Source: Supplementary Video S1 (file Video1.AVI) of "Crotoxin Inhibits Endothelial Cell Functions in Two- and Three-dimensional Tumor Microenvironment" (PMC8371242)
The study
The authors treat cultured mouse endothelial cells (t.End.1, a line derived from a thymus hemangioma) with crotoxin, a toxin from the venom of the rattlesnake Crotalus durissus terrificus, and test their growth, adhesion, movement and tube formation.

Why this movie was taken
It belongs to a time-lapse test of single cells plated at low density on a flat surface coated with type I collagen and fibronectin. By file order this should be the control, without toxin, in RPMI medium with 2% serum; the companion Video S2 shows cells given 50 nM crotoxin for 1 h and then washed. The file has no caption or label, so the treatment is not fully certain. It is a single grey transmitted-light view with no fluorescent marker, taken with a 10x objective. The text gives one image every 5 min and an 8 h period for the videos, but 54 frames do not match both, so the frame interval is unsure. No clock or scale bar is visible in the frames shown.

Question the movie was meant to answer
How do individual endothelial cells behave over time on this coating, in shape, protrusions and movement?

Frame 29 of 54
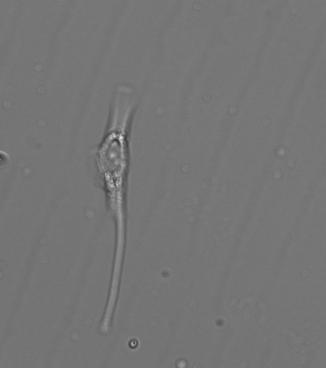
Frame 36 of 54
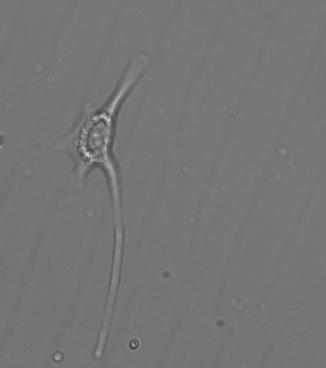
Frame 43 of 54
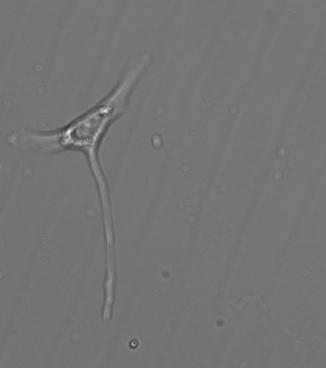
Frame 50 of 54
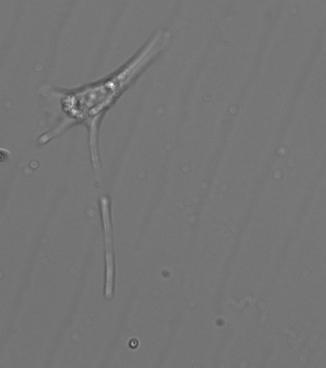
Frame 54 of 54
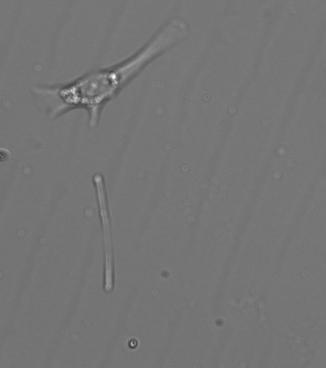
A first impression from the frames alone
The winning flank front may have met an unseen neighbour before it collapsed. From about frame 26, a refractile edge of some object shows on and off at nearly the same place on the border of the view, on the side the flank later faces. The flank sheet arises facing it (about frame 31) and lengthens toward it. Its tip reaches the border less than a nuclear length from the object around frames 44-46, then becomes a rod and collapses. The notes treat the cell as isolated and the collapse as failed competition. If the object is a cell, attraction followed by contact inhibition of locomotion could explain both the choice of front and its loss. The object could also be settled debris, and contact itself is never visible.

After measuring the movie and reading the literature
Edge object rocks like debris; contact never seen
In one cell, a blood-vessel cell's side arm passed very near a small object at the picture's edge and then withdrew, but the object rocks like loose debris and no touch is visible, so nothing shows that the object drew or repelled the arm.

The question was whether this cell's left-hand arm was drawn to, and then repelled by, a neighbour hidden beyond the picture's edge. We have 1 cell, 1 arm and 1 object. Three decisive tests cannot be run on the cropped movie: identifying the object, seeing contact at frame 45, and comparing front lifetimes with and without neighbours. What can be tested does not support the story.

The object is real. A refractile convex edge is above threshold on the left border in 29 of the 35 frames 20-54, and is present somewhat before frame 26. It rocks: its visible centre ranges over y 138-167 with sd 8 px, while a bead stuck to the dish has sd 0.4-0.6 px. A spread, attached cell would not be expected to do this (inference). A loosely held rounded body or debris would, and free bodies drift through other frames. A rounded or dying cell is not excluded.

The arm does come very near. The gap between object and arm is 3 px at frame 44, close to the limit of this view, then 8, 10 and 10 px in frames 45-47. No touch is visible, but the tip lies outside the picture at 45.

The alternative, competition with the upper-right front, has only weak support. At three thresholds that front shrank in frames 40-42 and was advancing again before the flank tip was seen withdrawn at 47. The start of its recovery varies between frames 43 and 45, so I withdraw the claim that it clearly preceded possible contact. Frame-to-frame correlations range from -0.01 to -0.57, and both fronts grew together in frames 34-39.

The stronger argument is that this cell loses arms anyway. Three other protrusions (the right arm of frames 12-20 and two spurs of 34-40) disappeared with no attached neighbour seen beside them. Left or upper-left sheets were already there in frames 1-18, and a new left sheet formed at 51-54. In Video2, a single, probably toxin-treated cell kept its sheet over settled particles in frames 24-42.

The paper tracks nuclei and does not discuss this event; Figure 3F shows other stills. Competing arms in endothelial cells are published (PMC12757058), as is spontaneous lamellipodium turnover (PMC3914813). Contact inhibition (PMC2927909) follows a contact that is not seen here.

I judge ordinary front turnover or competition beside a chance object about 70% likely, and hidden contact without attraction about 18%. Cause and mechanism are untested. The uncropped field would decide.

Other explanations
1. Living neighbour attracts, then contact inhibition (first reader), about 7%. For: nearness (3 px at 44) and retraction within about 3 frames. Against: rocking object, left sheets long before, no touch in view, a new left sheet afterwards.

2. Contact out of view with this body or another further left, without attraction, about 18%. For: tip hidden at 45; recovery of the rival front cannot be placed clearly before possible contact. Against: flank passes above the part of the object in view, with the gap widening to 8-10 px; thinning at x=20 and x=30 is spread over several frames.

3. Attraction without contact inhibition, about 4%. For: rough direction. Against: 1 event, thin coating on a rigid plate, unstable object.

4. Optical or codec artefact, about 1%. Against: strong contrast (about -60 to +60) in many frames.

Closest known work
PMC12757058 (opened, passages), nearest: HUVECs and macrophages on hexagonal adhesive networks, where arms compete with seesaw changes. Same: several arms, one lost while another advances. Different: patterned lines, actin marker, model; here 1 cell with only weak opposing changes.

PMC3914813 (opened, passages): lamellipodia appear and retract repeatedly in all directions without external cues. Same: spontaneous turnover. Different: mainly a model.

PMC2927909 (opened, passages): contact inhibition review. Same: collapse and turning. Different: it follows contact, which is not seen here.

PMC2711623 (opened, passages): cells sense distant neighbours on strain-stiffening fibrin. Different: soft gel, other cells.

PMC10797481 (abstract opening only): force communication between endothelial cells in fibrous matrices. Different substrate.

Left as new: nothing demonstrated.

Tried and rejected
The claim that the rival front recovered two frames before the flank tip left the view: withdrawn, as it depends on threshold. Smooth tapering of the whole flank: withdrawn, x=40 is not monotonic. Circle fits of the object (radius 3-40 px): unstable, no size claimed. Automatic segmentation missed the faint sheet in 31-40. Upper-front widths too noisy. First bead tracking failed, redone. Stage drift as cause of the rocking: rejected, background within about 0.6 px in frames 26-54.

